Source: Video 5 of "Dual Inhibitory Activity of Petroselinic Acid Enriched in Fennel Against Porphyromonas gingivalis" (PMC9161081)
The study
The authors test an n-hexane extract of fennel seeds, and a fatty acid isolated from it (petroselinic acid), on the oral bacterium Porphyromonas gingivalis and on gingipains, proteases that it releases into its culture medium.

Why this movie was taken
It is the vehicle control for movies in which the bacterial supernatant was preincubated with the extract or the fatty acid. Confluent monolayers of Ca9-22 cells, a human oral squamous carcinoma line, were washed and given culture supernatant from 48-h wild-type P. gingivalis, preincubated for 10 min at 37 °C with vehicle only (DMSO in balanced salt solution, 10% DMSO final). Single panel, bright-field time-lapse, no fluorescent marker. One image per minute for 30 min, 31 frames; the printed clock runs from 00:00 to 00:30 (read as hours:minutes). No scale bar is shown.

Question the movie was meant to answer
Does the appearance of the cell layer change over 30 min in this condition, and if so how and when?

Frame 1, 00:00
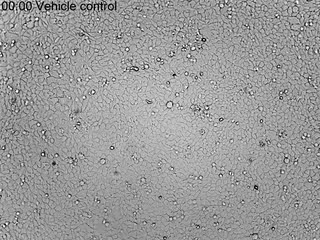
Ca9-22 cells, a gingival carcinoma line, form a continuous epithelial sheet here, each cell tied to its neighbours by cadherin-based junctions and to the dish by integrins bound to matrix. Those two anchorages, pulled against by the contractile actin cortex, keep an epithelial cell spread and flat. The bathing supernatant should carry gingipains, cysteine proteases that cut after arginine or lysine. In other work they degrade cadherins, integrins and matrix proteins, so cells lose their hold and round up, often well before they die. Because this supernatant met only DMSO vehicle, its proteases are probably still active, and the sheet serves as a readout of that activity: retraction, gaps or rounding would suggest the anchorages are failing, though without a label the movie cannot name the molecule being cut.

At time zero the monolayer is still intact. The cells tile the field as close-packed polygons whose borders are only thin, faint lines, as expected of flat cells that barely refract light, and no clear cell-free gaps separate them. The scattered refractile spheres, single or in small clusters, are probably loosely attached, dividing or dying cells and debris on the sheet. They were there at the outset, so they set the baseline against which new rounding must be judged.

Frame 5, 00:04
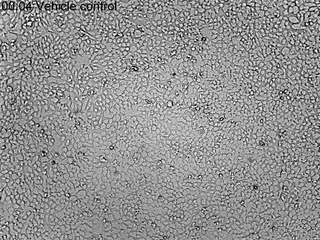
The Ca9-22 cells begin to contract and thicken within minutes, though the sheet still covers nearly the whole dish. The first minute brings only a slight sharpening; from about 2 min, cell outlines darken and cell bodies brighten steadily. The cells around the centre start with fainter outlines, but their contrast roughly doubles by 4 min, as it does toward the edges, so the whole field responds together. By 4 min many cells look like small, domed beads that bend light at their edges, while others, especially near the centre, still show as polygons with thickened outlines. Many of the refractile bodies present at the start are still in place, so the change lies in the sheet itself; some focus drift could exaggerate it.

This is too fast for death by a transcriptional programme. It fits gingipains cutting surface adhesions, so that cortical actomyosin tension pulls cells inward. Gingipains can also activate PAR receptors in other cells, which could add contraction. Osmotic shrinkage from the DMSO remains possible. In the upper part of the sheet, elongated cells radiate around a smooth patch. The pattern is faintly present from the start and sharpens as the cells thicken, so the patch is probably an area of very flat cells with its neighbours stretched around it.

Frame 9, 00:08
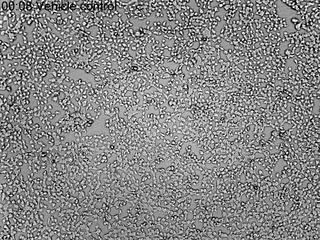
The Ca9-22 sheet is now tearing. Contraction outruns adhesion, and neighbours pull apart to leave bare substrate. Rounding progresses through 5 and 6 min with only small openings, mainly in the outer sheet; by 7 min distinct gaps appear, and by 8 min dozens are scattered over the sheet and the first have enlarged. Most are still separate holes, and together they expose only about 3 to 6% of the field. Focus drift cannot make such gaps, so the earlier thickening was probably largely real. Cells in the centre have also become small and refractile, but the gaps there are mostly smaller, as they also are in patches of the right and lower sheet.

Cells bunch along several gap margins and many still touch in chains, suggesting that some junctions outlast local substrate attachment and that groups recoil together. Retraction, more than cell loss, probably opens the gaps. The delay, then acceleration, fits proteolysis weakening many bonds until tension breaks the rest, each failure loading its neighbours. One of the largest openings forms beside the smooth patch ringed by radiating cells, where the sheet was probably already stretched.

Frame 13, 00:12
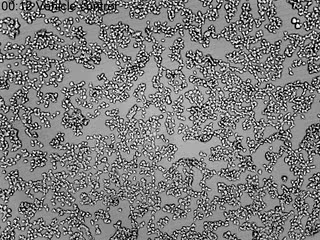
The Ca9-22 sheet turns into a net of cells pierced by widening holes, as its hold on the dish fails faster than the contacts between cells. Bare substrate grows from about 4% of the field at 8 min to about 22% at 12 min, the fastest exposure so far. New holes keep opening until about 11 min while the older ones widen and begin to join. By 12 min several have merged into large irregular openings, but most are still separated by bridges of cells. The centre, which lagged by a minute or two, now tears like the rest. Two areas still hold with only small gaps: one below and to the left of the centre, where cells look less refractile, and a broad block above and right of the centre.

Cells gather into compact clusters with scalloped edges, and thin chains, some one or two cells wide, bridge the openings. The layer behaves like a film dewetting: cortical tension and remaining cell-cell adhesion draw groups together once integrin-matrix anchorage weakens. Gingipains cut E-cadherin in kidney epithelium, but in gingival epithelial cells infected for 1 h the junction protein JAM1 was lost while E-cadherin was not (PMC6932823), which might explain the surviving contacts. This progressive tearing fits ongoing proteolysis better than osmotic shrinkage by DMSO, which enters cells quickly, but cannot exclude a solvent contribution. Rounding alone does not show that the cells are dead.

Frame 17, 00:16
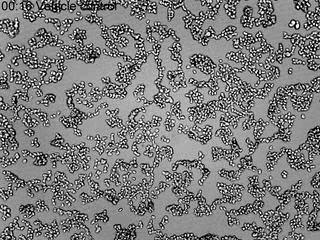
The Ca9-22 network coarsens, as groups of cells draw into denser clumps and the holes between them widen and merge. Bare substrate rises from about 22% to 35% of the field over these four minutes, with no sudden burst and at a falling rate. The less refractile region below the centre, among the last to hold, now opens too: its small gaps merge by 15 to 16 min, leaving rings and short chains of rounded cells. The broad block of cells above and right of the centre holds best and is still mostly covered.

Cell-cell contacts are now failing in places. A side bridge from the long central strand to its neighbouring cluster parts by 13 min, and a second strand appears to break near its top by 16 min, while the central strand survives and cells at its lower end gather into a compact knot. Most clumps stay roughly in place, so some points of attachment to the dish probably persist and keep the strands under tension. Either junction proteolysis or the pull itself could snap the weakest links. Shrinking cell cover still mainly reflects compaction; there is no clear mass detachment.

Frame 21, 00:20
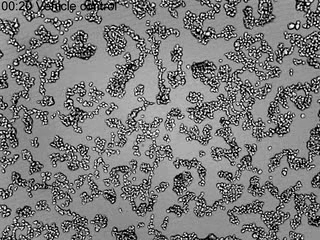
The Ca9-22 network is now resolving into separate, compact aggregates: weak bridges part while the groups on either side pull tighter. An open loop in the upper sheet closes into a dense oval, and a chain beside a dark clump right of the central strand is drawn into it by about 19 min. Several clumps look darker, probably because cells are piling up in more than one layer as their edges come free of the dish.

The knot at the lower end of the central strand rounds up and loses its thin side link by 20 min, and the second strand is now clearly parted at its top. The central strand still holds. Such rounding suggests that cell-cell adhesion and cortical tension still act after much substrate anchorage has failed, so junctions are probably weakened rather than abolished. The change is slower than the tearing at 8 to 12 min, perhaps because much of the stored tension has been released. Most aggregates remain in place, with no mass detachment or obvious widespread lysis.

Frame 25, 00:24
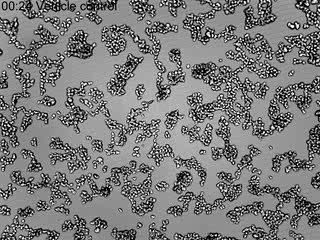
The Ca9-22 aggregates keep pulling apart and compacting, but slowly and locally, as fewer links remain to break. The oblong cluster left of the central strand separates from the arm above it by 22 min, then stands alone as a dense column. The central strand survives, but by 24 min it is shorter and kinked, and its end knot sits nearer the upper network. Losing that side load, or a foothold on the dish, would change the balance of forces and probably let the strand recoil.

Elsewhere, an open hook of cells below and right of the knot folds into a compact clump, and a clump farther right rounds up while a narrow neck still ties it to the group above. Residual junctions and cortical tension therefore probably still act together, even where weak links fail. Most aggregates stay in place, with no mass release or obvious lysis, so some substrate attachment probably persists; viability remains unknown.

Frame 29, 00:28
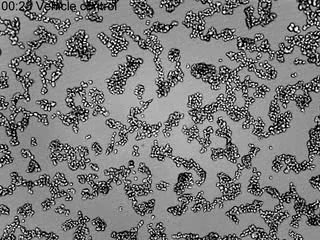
The Ca9-22 aggregates are still rearranging, but the overall pattern barely changes: bare substrate gains only about 2% of the field, so most of the retraction is probably complete. Clumps now join as well as part. The knot on the central strand meets the lower clump of the second strand by about 25 min, and by 28 min the two strands form a V. Cells also gather thickly where the central strand meets the upper network. A clump below the centre becomes tied by a thin neck to the arched group beside it by about 26 min and stays so. The folded clump below and right of the knot lengthens and takes in a small group at its lower end, but a narrow gap still separates it from its larger neighbour. Residual tension or drift of loosely held groups could bring clumps together; new contact does not prove that junctions have re-formed.

Meanwhile, a thin chain below the centre parts by about 26 min, and the dense oval in the upper sheet opens, leaving an arm of cells on its outer side. Compaction is therefore not one-way: contacts within clumps probably keep weakening, consistent with continuing proteolysis. No mass detachment or obvious lysis appears.

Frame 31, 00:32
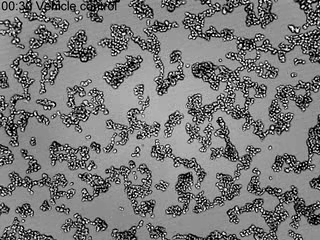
By the end of the recording (printed clock 00:30), the Ca9-22 aggregates have nearly stopped retracting, but loosely held groups still shift. The dense column left of the V swings at its lower end while its upper end stays almost in place, as if much of its underside is free and one foothold remains; fluid drift could also turn it. The tapered arm below swings upright and thins to a few cells at its base, so weak links are probably still loosening. In the lower left, two clumps come into contact. The V persists, with no mass detachment or obvious lysis.

Over 30 min, the intact sheet contracts from about 2 min, tears from 6 to 8, becomes a network by 12, then compacts ever more slowly. This fits gingipain activity surviving vehicle treatment, with anchorage failing before cell-cell adhesion. Separating proteolysis from DMSO effects would need vehicle without supernatant or a gingipain inhibitor.

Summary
Ca9-22 cells stay flat while integrin-matrix anchorage and cell-cell junctions resist their contractile actin cortex. The supernatant probably carries active gingipains, proteases known from other work to cut adhesion proteins. At 00:00 the sheet is continuous, with thin, faint cell borders. From about 00:02 the cells clearly contract and thicken, and by 00:04 many are small, refractile beads. Small openings appear at 00:05 to 00:06, distinct gaps by 00:07, and scattered tears over the sheet by 00:08. Bare substrate then spreads fastest, from about 4% of the field at 00:08 to 22% at 00:12, when the cells form a net around widening holes. The holes merge and the net breaks into clumps and strands, with about 35% bare at 00:16 and 45% at 00:24. Retraction then nearly stops, while loosely held groups swing, part or touch until 00:30 (about 48% bare). In this field neighbours stay together as bare substrate spreads, so anchorage to the dish probably fails before cell-cell adhesion. No mass detachment or obvious lysis is visible; viability is unknown.

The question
Yes, the appearance of the layer changes strongly, and the movie answers this clearly for this field. The intact sheet at 00:00 is rounding by 00:04, tearing by 00:08, an open net at 00:12 to 00:16, and mostly compact aggregates and strands by 00:24. The last printed frame, 00:30, differs little from 00:24. The second vehicle field also rounds within minutes and ends as clumps on bare substrate. Vehicle treatment therefore did not prevent the supernatant from disrupting the layer. The cause is answered only partly: gingipain proteolysis fits, but other bacterial products and the medium change are not separated here. In the companion movie with 640 µg/mL extract the layer thickens slowly but does not tear in 30 min. If it held the same solvent, DMSO alone is unlikely to cause the tearing.

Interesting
1. Cells stay in chains and clumps after the sheet loses its hold on the dish. Junctions may resist cleavage longer than matrix anchorage; in gingival epithelial cells infected for 1 h, JAM1 was lost but E-cadherin was not (PMC6932823). In the second vehicle field, however, many cells part singly or in small groups by about 00:06 and gather into clumps only later, so cells may also simply stick together. Confidence: high for the pattern here, low to moderate for the cause. Test: image tagged E-cadherin and a focal adhesion marker, with immunoblots over time, with and without gingipain inhibitors.

2. Rounding begins within minutes, tearing accelerates to 00:12, then retraction slows. Tension may break weakened bonds in a cascade until it is spent; PAR-driven contraction could contribute. Confidence: moderate for the cascade, low for PAR. Test: inhibit myosin II, ROCK or PAR2, and image calcium.

3. The sheet tears unevenly. The centre lags by only a minute or two, while a block above and right of it and an area below and left of it hold longest (about 16 to 17% bare at 00:16, against 35% overall). Cell density, anchorage or local protease delivery may differ. Confidence: fairly high for the pattern, low for its cause. Test: replicate fields, density maps, gentle mixing and a fluorogenic gingipain substrate.

